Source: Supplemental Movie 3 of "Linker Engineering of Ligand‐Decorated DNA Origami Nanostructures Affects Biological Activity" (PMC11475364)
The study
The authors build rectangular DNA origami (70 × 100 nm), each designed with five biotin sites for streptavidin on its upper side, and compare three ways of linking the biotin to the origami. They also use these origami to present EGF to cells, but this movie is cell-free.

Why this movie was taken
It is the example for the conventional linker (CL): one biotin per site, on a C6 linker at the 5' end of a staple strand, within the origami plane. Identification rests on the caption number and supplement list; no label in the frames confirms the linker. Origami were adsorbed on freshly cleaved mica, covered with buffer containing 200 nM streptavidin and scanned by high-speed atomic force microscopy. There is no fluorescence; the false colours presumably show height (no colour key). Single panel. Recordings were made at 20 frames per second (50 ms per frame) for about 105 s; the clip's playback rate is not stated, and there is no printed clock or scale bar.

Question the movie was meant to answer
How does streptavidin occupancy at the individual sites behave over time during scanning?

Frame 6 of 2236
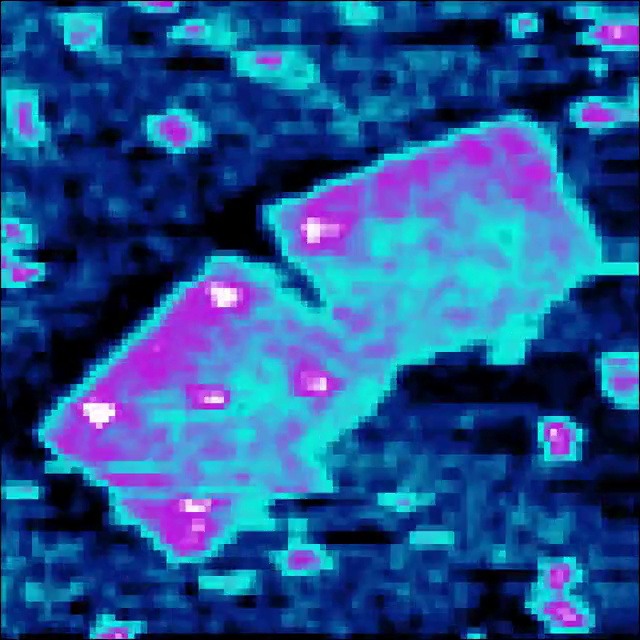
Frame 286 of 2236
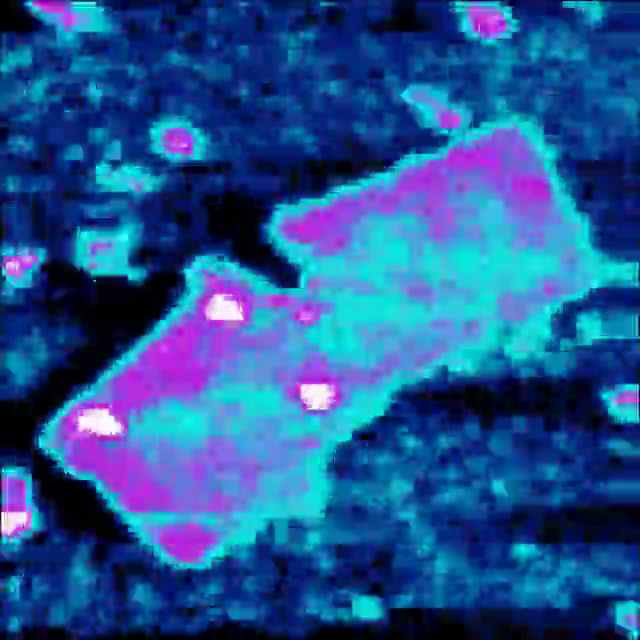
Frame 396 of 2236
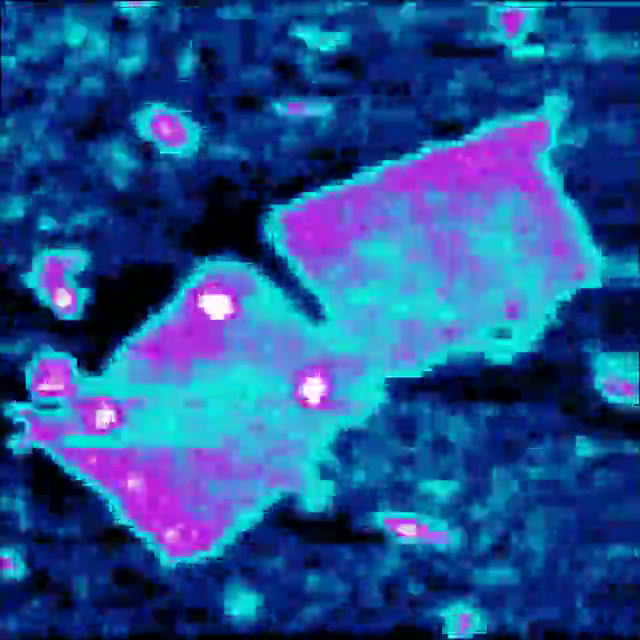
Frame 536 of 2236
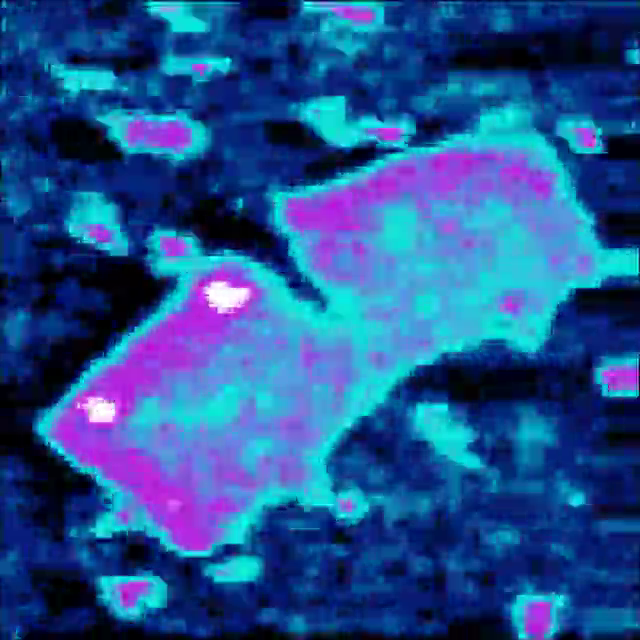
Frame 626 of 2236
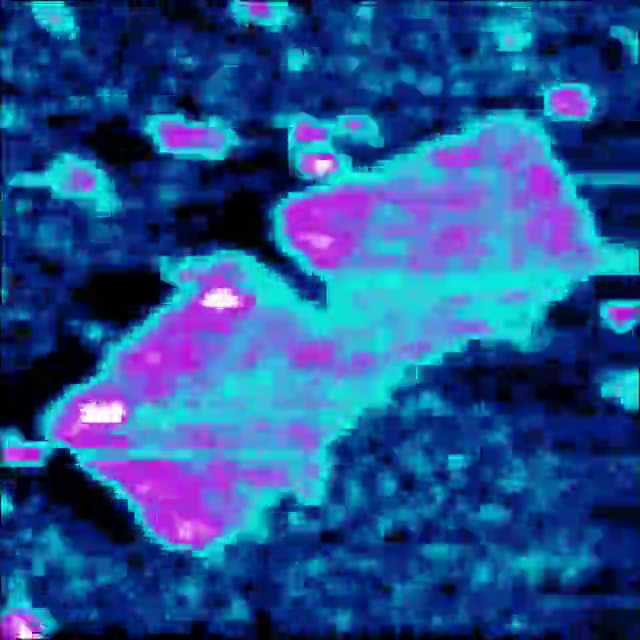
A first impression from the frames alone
The two surviving biotin sites change stability in opposite directions. Seen: by the counts in the notes, the farther outer-edge site is lost only twice in the first ~43 s (near 7.6 and 34.8 s), then 13 times in the last ~68 s. The notch-side site does the reverse, with four losses in the first ~22 s and four in the remaining ~90 s. Inference: if tip force alone set the loss rate, both sites should drift together. Opposite trends suggest that each attachment ages in its own way. At the farther site, repeated pulling may have peeled back the 5' end of the staple, leaving biotin that is easily reached but poorly supported. At the notch-side site, a better-seated biotin or a second contact may have formed. Counts are small and losses cluster, so chance remains possible.

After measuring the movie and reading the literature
Opposite drift of two binding sites: probably chance
Two protein-binding sites on a DNA tile seem to change stability in opposite directions under a scanning tip, but with only 15 and 8 loss events, two sites with unchanging loss rates would show as strong a contrast in about 18 to 44% of simulations.

On this DNA tile two outer-edge sites keep their streptavidin almost throughout, while other sites empty early. The first reader noticed that one survivor seems to grow less stable and the other more so. The counting is right; the conclusion is not earned.

The limits come first. Only every fourth frame could be read, there is one CL movie, and power is low: a real four-fold change would be caught 37% of the time at the farther site and 34% at the notch site. Real ageing is therefore not excluded.

After drift correction both sites give two-level traces, and each dip is a visibly empty site. The farther site is lost twice by 43 s and 13 times afterwards; the notch-side site four times by 22 s and four times afterwards. Every loss refills within a few sampled frames.

A constant rate explains both records. None of the tests without a chosen split rejects it at either site, at any of three thresholds. Two steady sites give an opposite pair this strong in 18-44% of simulations. The reader's own split times, uncorrected, reach only 0.054 and 0.057 at best. The notch site also ends with a cluster of three losses, hard to call stabilisation.

Some measurements lean the other way. The farther spot shrinks while occupied, even after allowing for dependence between frames (p 0.018), and shows more partial dips after the first quarter. The farther site may really have changed a little. Line glitches do not explain it: away from the site they are no commoner when it is empty.

The other movies do not show the contrast. With the bidentate linker, four of five sites are never lost and the fifth has no trend. With the single-strand linker, none of eight sites becomes significantly more stable; one, site d, is stable for 280 sampled frames and then flickers five times. That is a stronger hint than the reported pair, but one of eight.

The paper reports fluctuating sites, broad residence times, falling mean occupancy and tip-induced loss, but I found no per-site test of rate against time. Kielar et al. already proposed that tip pulling can reversibly alter a spacer and its affinity. This movie adds no firm evidence; peeling and reseating are untested.

Scoring every raw frame of the 108 fluctuating CL sites, with a per-site trend test, would settle it.

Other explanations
1. A real change at the farther site alone, of whatever cause (staple peeling, different streptavidin orientation, spacer change): about 15%. For: spot shrinkage, partial dips; SL site d goes from stable to flickering. Against: 0 of 3 thresholds reject constancy; d is 1 of 8 sites on another linker (KS p about 0.02 after multiplying by 8). Peeling, reseating and a second contact are all untested. The full claim, with the notch site stabilising too, is less likely still (about 5%, included here).
2. Imaging change (tip, force, line glitches): about 10%. For: a whole-tile glitch measure rises from 0.27-0.34 of frames to 0.43-0.64 and is commoner when the farther site is empty, 79% versus 46%. Against: measured on rows away from the site, glitches are not tied to loss: 11% of 19 empty frames versus 9% of occupied ones, Fisher p 0.69; notch 17% of 12 versus 21%, p 1.0. So the first link probably reflected the loss itself or local streptavidin. Tip force is not visible.
3. Mobile streptavidin nearby: about 5%. For: coverage near the farther site is higher in the last three octiles. Against: it was also high in octile 2 and low around frames 840-1400, when losses were frequent.
4. Scoring, drift, repeated frames, colour scale: excluded as the source of the events.

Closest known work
Nearest: PMC7496922 (Kielar 2020; opened in part). Same: HS-AFM tip removes streptavidin from biotinylated DNA origami, and pulling is proposed to alter the biotin spacer and so its affinity, reversibly ("tip-induced affinity variations"). Differs: line rates up to 70 Hz, T4 spacers, yields averaged over 15 sites, affinity for rebinding rather than per-site loss rate. What is left as new: only per-site time dependence of the loss rate, which 0 of 2 CL sites here support.
PMC11475364 (source; opened): same data and fluctuations; no per-site time trend.
PMC7096159 (Sedlak 2020; opened in part): unbinding force depends on streptavidin attachment geometry, so attachments can differ in strength; no ageing of one site, no origami.
PMC5913233 (seen in search only): position-dependent staple incorporation and accessibility; not kinetics.

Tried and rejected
- First registration ran out of memory; redone at half size.
- In-between frames: not returned.
- Thresholds 0.83, 0.87, 0.90: same direction, constancy never rejected.
- Alternate sampled frames: 9 farther losses in each half-series (2 by frame 860) and 6 notch losses, 3-4 early; so not one sampling phase, but power is low.
- Glitch explanation: suggested by a whole-tile measure, not upheld on rows away from the site.
- Spot shrinkage: first p (3e-5) ignored dependence between frames; blocked p 0.018, one of several measures tried.
- Trend tests at the three other CL sites are not used: they include late fluctuations around the empty level. Their low p values (U KS 0.016; B 0.027) are therefore not evidence for ageing.
- Pooled SL sites: z 2.31, p 0.02; without site d 1.39, p 0.16. Pooled CL pair: z 0.41, p 0.68.
- BL drift exceeded the first search window; corrected.

